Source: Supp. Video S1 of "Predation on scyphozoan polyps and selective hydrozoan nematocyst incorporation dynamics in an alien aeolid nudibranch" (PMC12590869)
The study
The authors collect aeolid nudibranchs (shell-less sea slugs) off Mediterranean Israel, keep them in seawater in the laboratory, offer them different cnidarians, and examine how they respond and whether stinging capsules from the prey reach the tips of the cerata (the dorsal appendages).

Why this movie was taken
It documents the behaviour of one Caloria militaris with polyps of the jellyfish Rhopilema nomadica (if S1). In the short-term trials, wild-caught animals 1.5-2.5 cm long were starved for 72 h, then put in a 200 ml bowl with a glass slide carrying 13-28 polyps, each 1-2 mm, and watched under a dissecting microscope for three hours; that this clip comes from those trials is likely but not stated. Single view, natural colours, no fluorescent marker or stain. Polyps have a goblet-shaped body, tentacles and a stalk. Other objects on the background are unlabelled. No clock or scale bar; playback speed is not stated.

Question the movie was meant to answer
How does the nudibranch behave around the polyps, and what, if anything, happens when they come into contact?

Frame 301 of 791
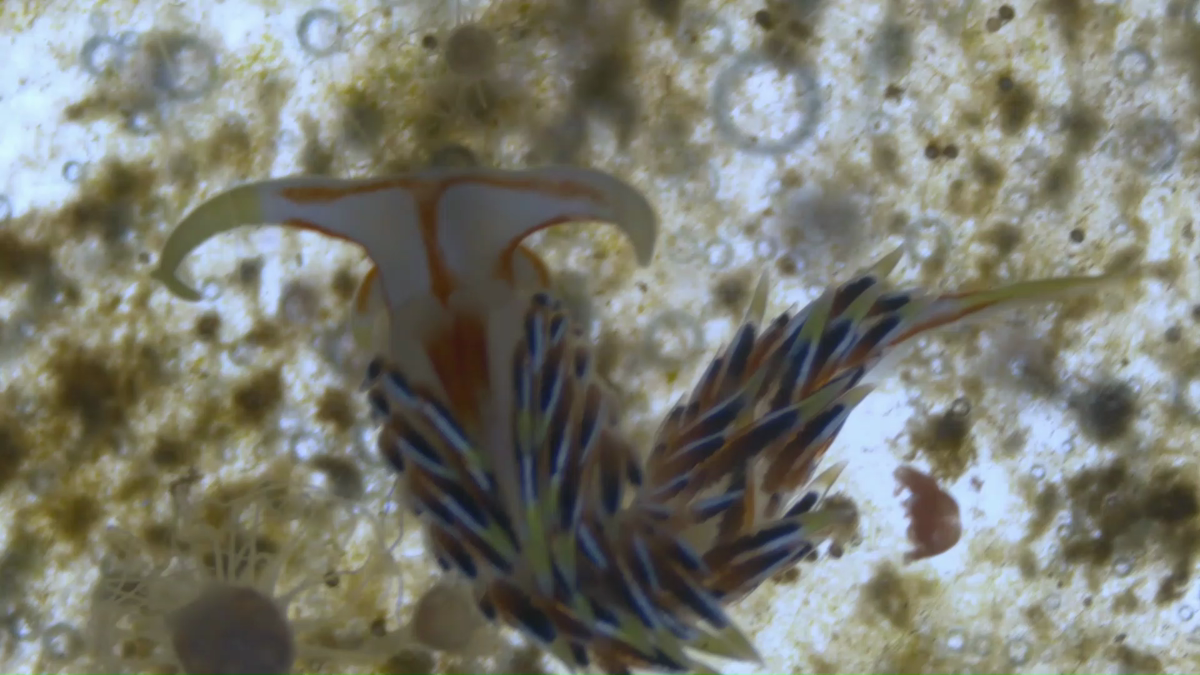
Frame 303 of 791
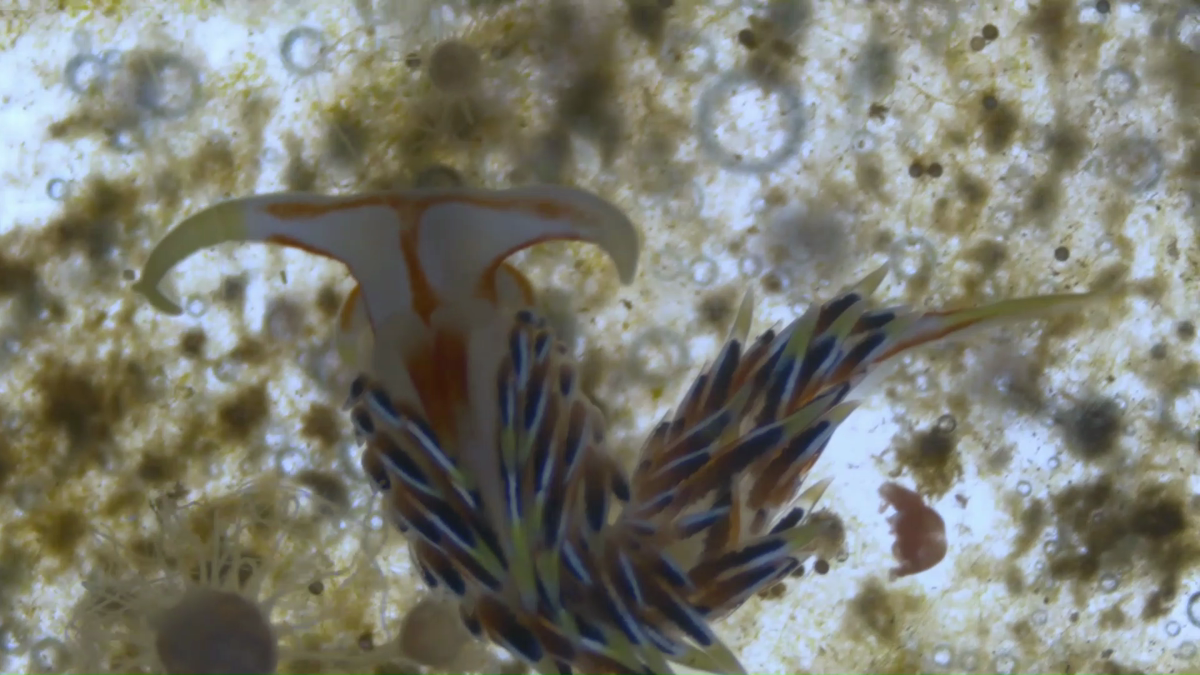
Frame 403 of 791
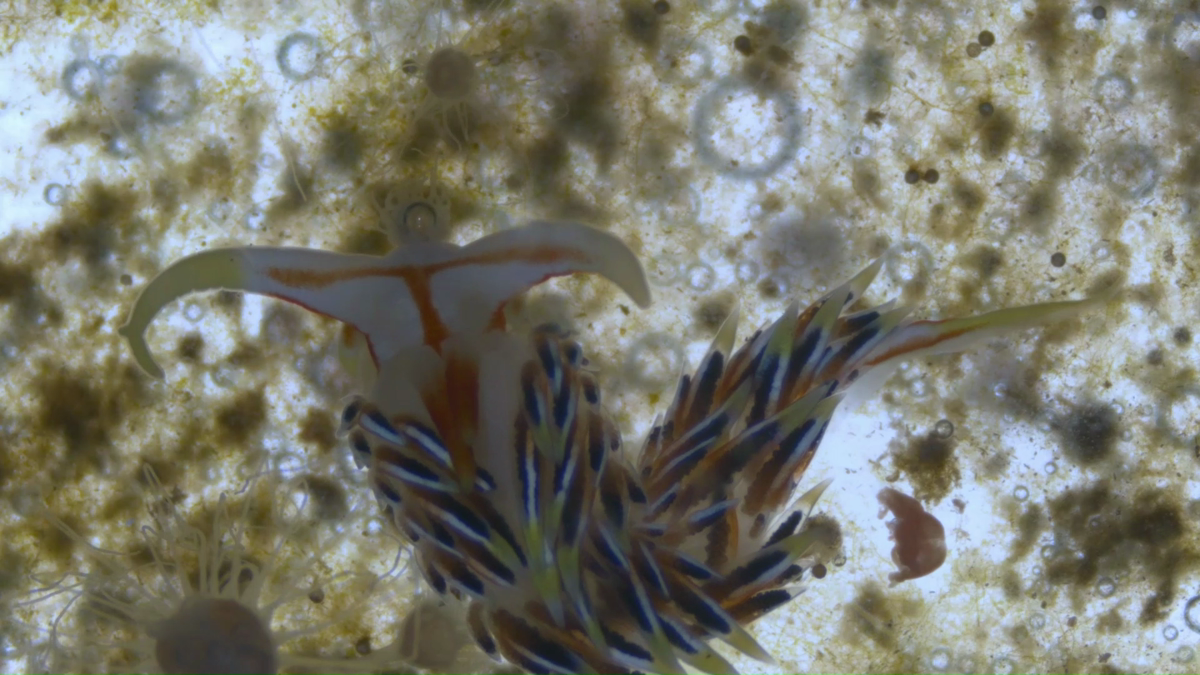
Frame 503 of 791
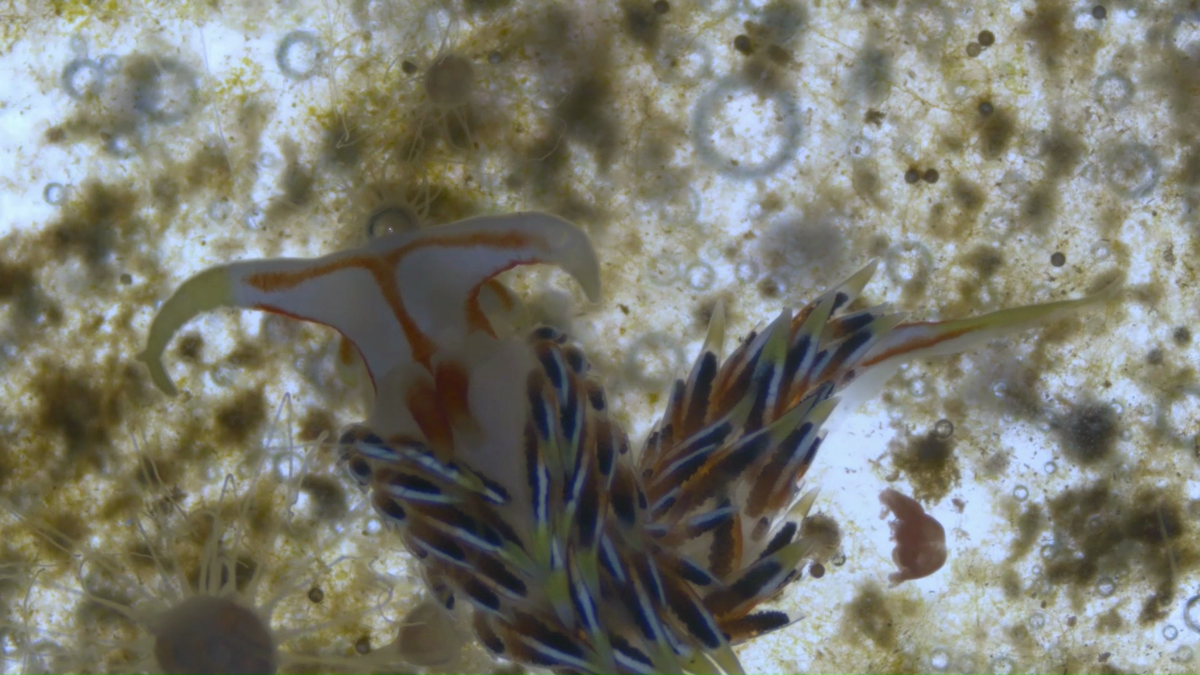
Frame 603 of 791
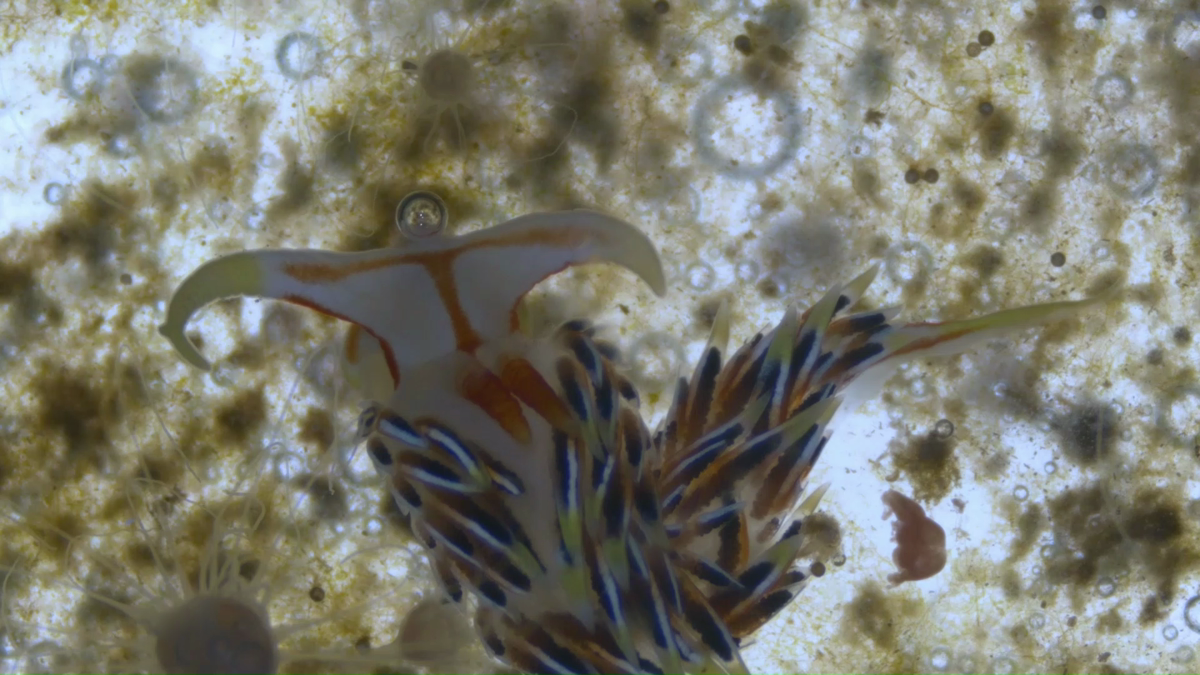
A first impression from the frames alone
Prey appears to be taken base-first, with the stinging crown disappearing last. Frames: during the sideways swing, the polyp's lower part lies under the head while its crown stays open on the side away from it. The crown is then reduced to a tuft, stubs and a scrap drawn toward the head. Inference: the slug may attack the calyx or stalk first and take the tentacles last, when they can no longer act as a coordinated defence. Established knowledge: scyphozoan polyp tentacles are rich in nematocysts, so the order of ingestion could affect both sting exposure and the supply of intact capsules to the cnidosacs. The mouthparts are hidden, so the order is not proven.

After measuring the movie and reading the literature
Tentacle scraps go last; bite direction unseen
In the one attack filmed here, a sea slug makes most of a jellyfish polyp disappear from view in a fraction of the clip and a few tentacle scraps go last, but the mouth is hidden, so the clip cannot show whether it starts at the polyp's base, side or top.

What cannot be tested comes first. The slug's mouth is hidden in this clip, so where it first bites the polyp cannot be seen. The one test I could run on order came out against my own first draft.

The first reader saw a polyp whose near part lay under a slug's head while its tentacle crown stayed open on the far side, then shrank to scraps. In this one attack (1 of 1) that is partly right. From frame 363 to about 509 the far crown is open. After 525 only a tuft, stubs and a scrap remain. The change is abrupt: a window left of the polyp falls from 0.81 different from empty background at frame 519 to 0.07 at 525, with no sign of an edit.

One object needs a new name. The bright ball at the head edge is a gas bubble, veiled until frame 519 and bare from 525. It is not a persisting polyp body.

I first wrote that disc and crown go together. Rings centred on the bubble do not support this. The inner ring falls from 0.82 at frame 509 to 0.25 at 519, while the tentacle ring stays at 0.18-0.28 and falls only afterwards, to 0.02 at 529. That fits body before tentacles. It is weak evidence, because the score depends on the background behind a moving polyp, and the bubble still looks veiled while the inner ring falls. It also fits a sideways bite. No base or stalk is seen entering.

The other movies do not repeat the order (0 of 2). In movie 1 the body and the projecting tentacles remain visible together and fade together; I withdraw my statement that it shows trailing tentacles. In movie 3 tentacles are not resolved, and a small spot stays after the polyp ring is taken, possibly its foot.

The paper says R. nomadica polyps are engulfed from the top, leaving the stalk. This clip is probably C. andromeda, for which the passages I read give no order. All three figures were opened and none shows the attack. The authors found no scyphozoan capsules in the cnidosacs, so the proposed effect on capsule supply has little support here.

My judgement: top engulfing with far tentacles last, about 45%; side-on seizure, about 30%; base-first, about 15%; an order made only by covering and contrast, about 10%. Seen: abrupt loss and scraps last, once. Untested: bite site, cause and any protection from stings. Side and underside views of many attacks would decide.

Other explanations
1. Side-on seizure of the near rim, working across to the far tentacles, about 30%. FOR: near side covered while the far crown is open; ring order. AGAINST: mouth not seen.
2. Base-first or calyx-first, crown left until last (the first reader's), about 15%. FOR: far crown outlasts the covered side; inner ring falls first. AGAINST: no stalk or base seen entering; 0 of 2 other movies show it; the authors' wording for R. nomadica is the opposite.
3. Apparent order made only by covering, movement and contrast, about 10%. FOR: windows respond to polyp and head movement and to the dark background patch. AGAINST: tissue really goes, leaving a bare bubble, and scraps are seen directly.

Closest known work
Nearest opened: PMC12590869, the source: same slug and clips, R. nomadica engulfed from the top with the stalk left. Left over beyond it: in 1 of 1 attack on a probable C. andromeda polyp, tentacle scraps are the last visible tissue; a detail of one clip, without a direction. PMC12057695 (opened by keyword only): Berghia on Exaiptasia, social predation; no first-bite site in the passages returned. PMC9016961 (listing only, not opened): nematocyst storage in Berghia. Hernroth and Gröndahl 1985, Hoover 2012 and Takao 2014 are cited by the source and were not read, so earlier accounts of bite order are not excluded.

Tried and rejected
My own first-draft claims, withdrawn: (a) disc and crown vanish together: a check puts the inner-ring drop 8-10 file frames earlier; (b) movie 1 shows tentacles trailing after the body is hidden: closer frames show body and tentacles visible together.
Also rejected: a cut or dissolve at 519-525; automatic circle tracking, unstable; whole-scene difference images, dominated by head and bubble; first ring test with two badly placed centres. In a check late values (533-545, 571) are disturbed by the bright gap and head movement and by a failed highlight fix, and are not used. Bubble size: hand-read radii vary 16-24 px, one failed reading of 10; not interpreted. Searches 25, 26, 27, 30, 31, 32 and 38 found no direct account of bite order in titles and abstract openings.

